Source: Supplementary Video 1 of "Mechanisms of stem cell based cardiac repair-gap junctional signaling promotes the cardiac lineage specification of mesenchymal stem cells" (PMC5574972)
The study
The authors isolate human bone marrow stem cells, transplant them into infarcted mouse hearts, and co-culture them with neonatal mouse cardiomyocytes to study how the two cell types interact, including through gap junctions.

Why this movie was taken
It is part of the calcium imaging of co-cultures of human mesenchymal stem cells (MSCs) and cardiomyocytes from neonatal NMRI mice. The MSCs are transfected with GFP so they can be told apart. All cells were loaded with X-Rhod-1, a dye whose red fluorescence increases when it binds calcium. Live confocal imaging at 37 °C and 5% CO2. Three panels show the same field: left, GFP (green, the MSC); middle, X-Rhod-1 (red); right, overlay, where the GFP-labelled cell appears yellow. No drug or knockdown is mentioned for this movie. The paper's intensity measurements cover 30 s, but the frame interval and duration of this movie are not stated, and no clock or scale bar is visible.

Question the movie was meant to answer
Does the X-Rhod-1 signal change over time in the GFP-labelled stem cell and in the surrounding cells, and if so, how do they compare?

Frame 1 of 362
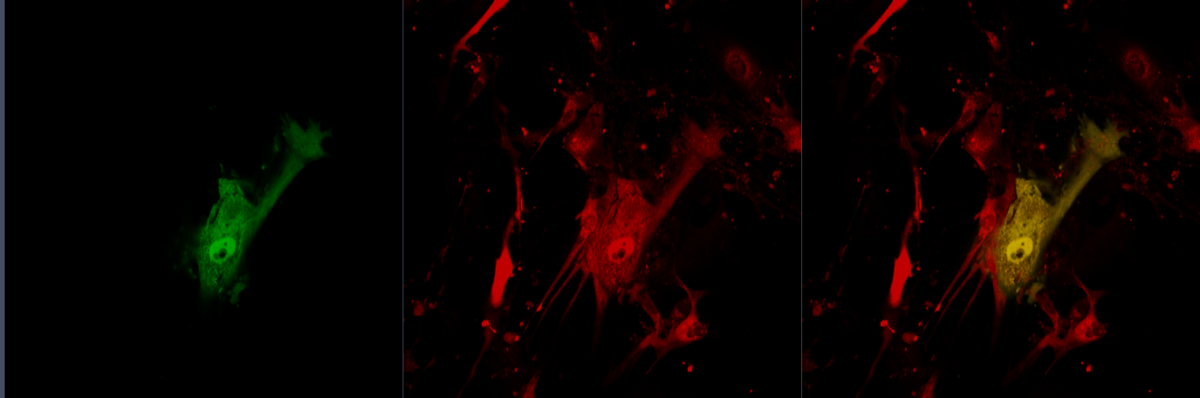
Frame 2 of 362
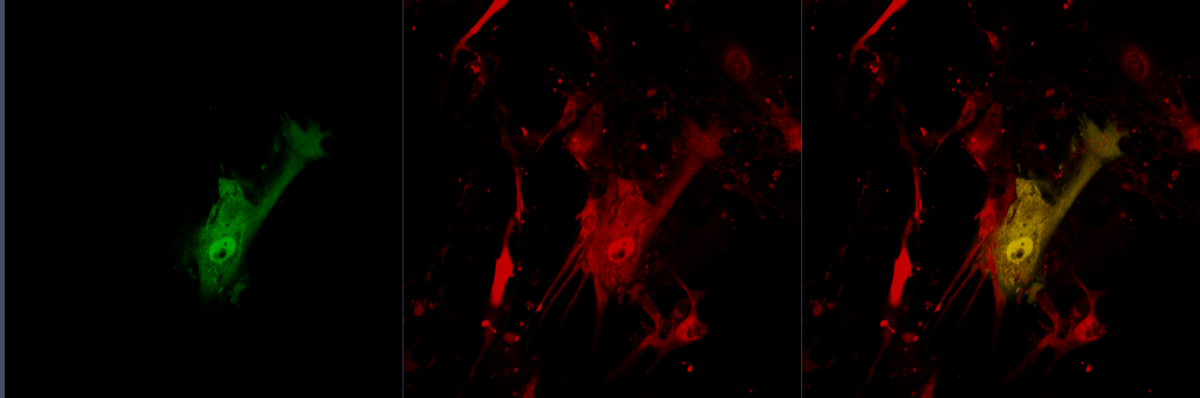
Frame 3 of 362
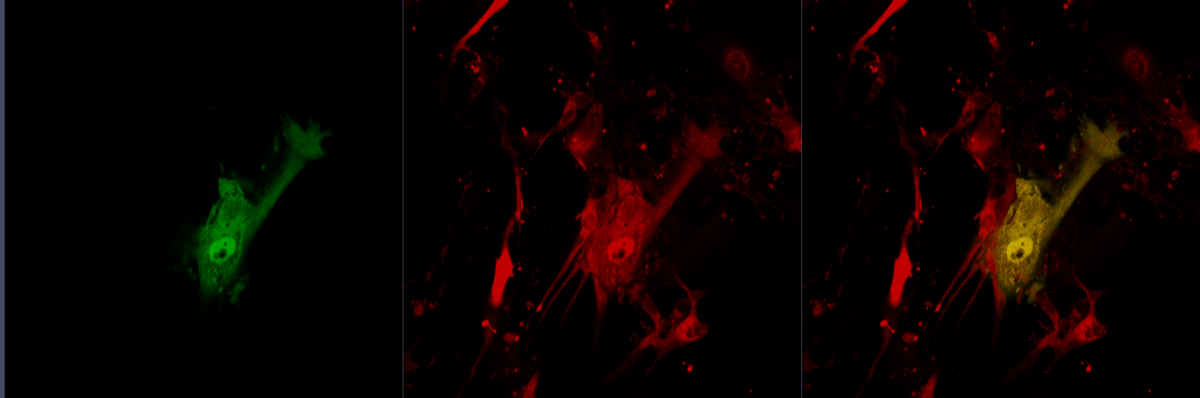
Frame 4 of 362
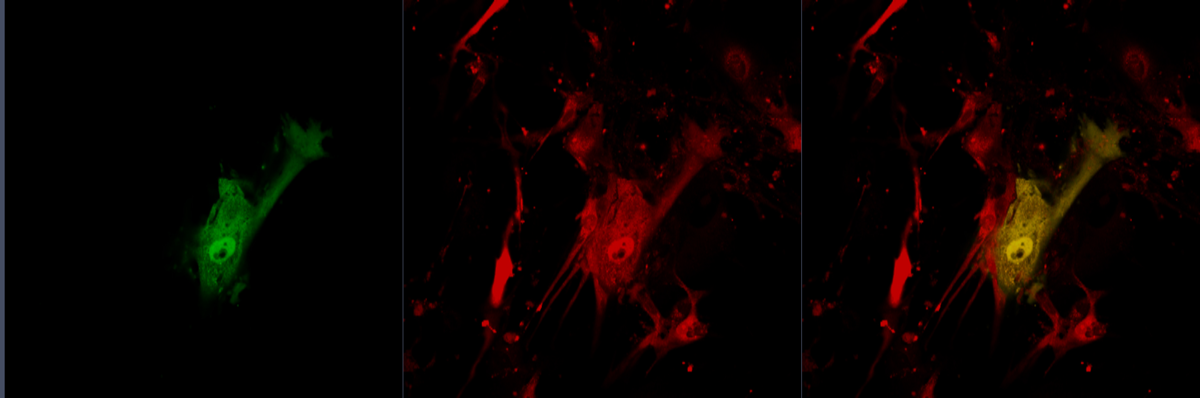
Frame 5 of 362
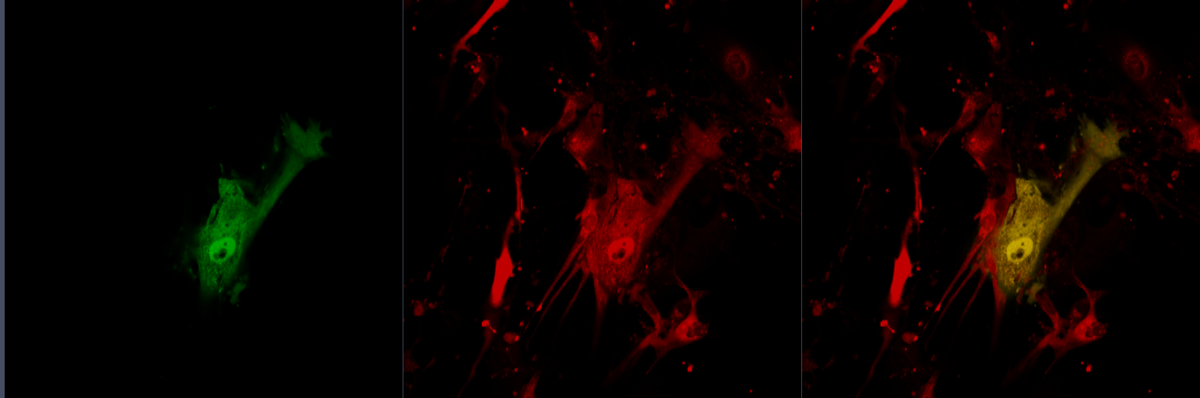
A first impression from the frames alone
Perinuclear calcium waves grow rarer while the network keeps beating at the same rate. Seen: on the kymograph line through this cell, the bright streaks lie about 6-15 frames apart early on, about 11-20 frames apart in mid-movie, and about 26, 26 and 31 frames apart at the end (near frames 256, 282, 308 and 339). The rest of the network still beats about every 3.7 frames. The cell's tail still rises with the network at the end, so the input has not simply stopped. Known: calcium waves need enough store load and excitable release channels. Inference: the threshold for turning a local beat into a cell-wide wave is rising, through poorer store refilling, release-channel refractoriness or light damage. Several gaps are close to 3, 4, 5 or 7 beats, which hints that a beat triggers each wave but only some succeed. With reading errors of about one frame, that match is weak.

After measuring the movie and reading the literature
Failing calcium waves beside steadily beating heart cells
In one cell near the labelled stem cell, calcium waves reached the nucleus less and less often (11, 10, then 4 per third of the movie) while neighbouring cells kept their beat rate, apparently because waves came to need longer rests to get through and late on none started at the cell's far end; neighbours' calcium signals weakened too.

A cell beyond the labelled stem cell's fan does not follow the culture's beat as a whole. Its tail flickers with the network about every 3.7 frames, and now and then a calcium wave runs along its body past the nucleus. The first reader said these perinuclear waves become rarer while the network keeps its rate. That is correct in this one cell: 11, 10 and 4 waves per third, intervals lengthening to 26-31 frames (p=0.002), with the beat period between 3.62 and 3.77 frames. Bleaching, drift and lost sensitivity do not explain it.

What limits the story comes first. The cause cannot be tested: there is no low-light control, no store measurement and no second cell, and the only other movie has no calcium dye mentioned. The network was not unchanged: calcium amplitudes in neighbours and in this tail roughly halved. And the fraction of tail-side waves that reach the nucleus, 7 of 8, 6 of 11 and 4 of 8, does not fall significantly by itself (p=0.28).

The kymograph along the cell refines the finding. Waves enter from both ends. Six of the first eight whole-cell waves began at the far end, none of the last six (p=0.010). Whole-cell waves slow only modestly, 5, 5 and 4 per third, with intervals from about 22 to 28 frames. Most of the thinning is therefore the loss of partial waves that used to reach the nucleus and stop just beyond it.

Whether a tail-side wave passes depends on how long ago the last one did and how late in the movie it is. Early, rests of 7-14 frames were usually enough; late, 14, 14, 17 and about 22 failed and 25 or more succeeded, with one success at 14. Since each success resets the clock, I simulated this and recomputed the rests: the rest effect stays at p=0.0005 and the time effect at p=0.018, although rests alone separate outcomes poorly. The amplitude just upstream does not differ between successes and failures (p=0.50), which favours slower recovery over a weaker trigger; but three of four late failures were already weak at the junction, so the two are not cleanly separated. Beat locking supports the reader's idea that beats trigger the waves, except that the six late ones alone do not show it. The nuclear and tail regions may even be two overlapping cells.

The source paper reports amplitudes and short traces only. Regional wave failure is known under imposed acidosis, and release refractoriness from pacing and models. This is a real, measurable event of a known kind, in one cell, of modest interest.

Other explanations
1. Bleaching or missed detection (about 3%): surviving waves keep full dF/F; injected 40% event visible.
2. Drift or focus (about 5%): none lateral, sharpness stable; slight axial change cannot delete whole events and spare others.
3. Weaker trigger rather than slower recovery (about 30% as main cause). For: tail and network amplitudes roughly halved; junction amplitude is lower in failures (0.45 against 0.87, p=5e-5), including 3 of 4 late failures, though the junction is already part of the failing wave. Against: amplitude at the root, just upstream, does not differ between successes and failures (0.53, 0.45, p=0.50), does not fall significantly with time (rho -0.32, p=0.10), and leaves the wait and time effects unchanged.
4. Loss of the far-end source (real contributor): 6 of 8, then 0 of 6 (p=0.010). Found after looking; chance silence, or the tail source simply taking over, not excluded.
5. Waves random to the beat (about 10%): rejected over the whole movie; not for the late tail-origin waves alone (R=0.59, n=6, p about 0.13).
6. Strict 2:1 block late: not established (runs test p=0.12).
7. Coarse sampling: at 3.7 frames per beat, amplitudes are undersampled and the beat could be aliased, so the apparent network weakening could partly be sampling.
8. Two overlapping cells (about 25%): tail and nuclear regions have separate correlation maps, so the failure may be transfer between cells.

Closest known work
Nearest: PMC5852542 (opened): rat ventricular myocytes; calcium waves frequently fail to propagate in an acidified part of a cell, start less often there and more often elsewhere; waves through gap junctions have a high failure rate. Same: regional wave failure and shifted origin. Differs: imposed acidosis, isolated adult cells. Left as new: failure growing over one untreated recording beside a beating network, in one cell.
PMC3563653 (opened): model; slow recovery of release channels gives alternating calcium release. Differs: model, fast pacing.
PMC9855423 (opened): atrial alternans with release refractoriness and reversed propagation. Differs: paced adult atrial cells.
PMC8063103 (opened): model of calcium silencing, edge responds and centre does not. Differs: long-term remodelling.
PMC6062622 (opened): waves in some cells of trabeculae, timed after beats. Differs: waves become more synchronous, not rarer.
PMC10632396 (opened): fibroblast-cardiomyocyte contacts; searched words gave nothing relevant.
PMC3656860 (abstract only): timing statistics of spontaneous calcium release.

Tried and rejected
Bleaching, lateral drift, repeated frames, lost sensitivity. Strict 2:1 block not established (p=0.12). Success fraction first against last third: not significant (p=0.28). Waiting time without movie time: not separating (p=0.12). Root amplitude as predictor of success: none (p=0.50). The first permutation test held waits fixed although successes reset them; replaced by simulation with waits recomputed. Automatic slope classification of direction was unreliable; replaced by arrival times at fixed zones, checked on the kymograph. The tail-side wave list and far-origin frames were chosen by eye from detected peaks. Far-origin phase lock (R=0.99, n=6) is post hoc and carries little weight.

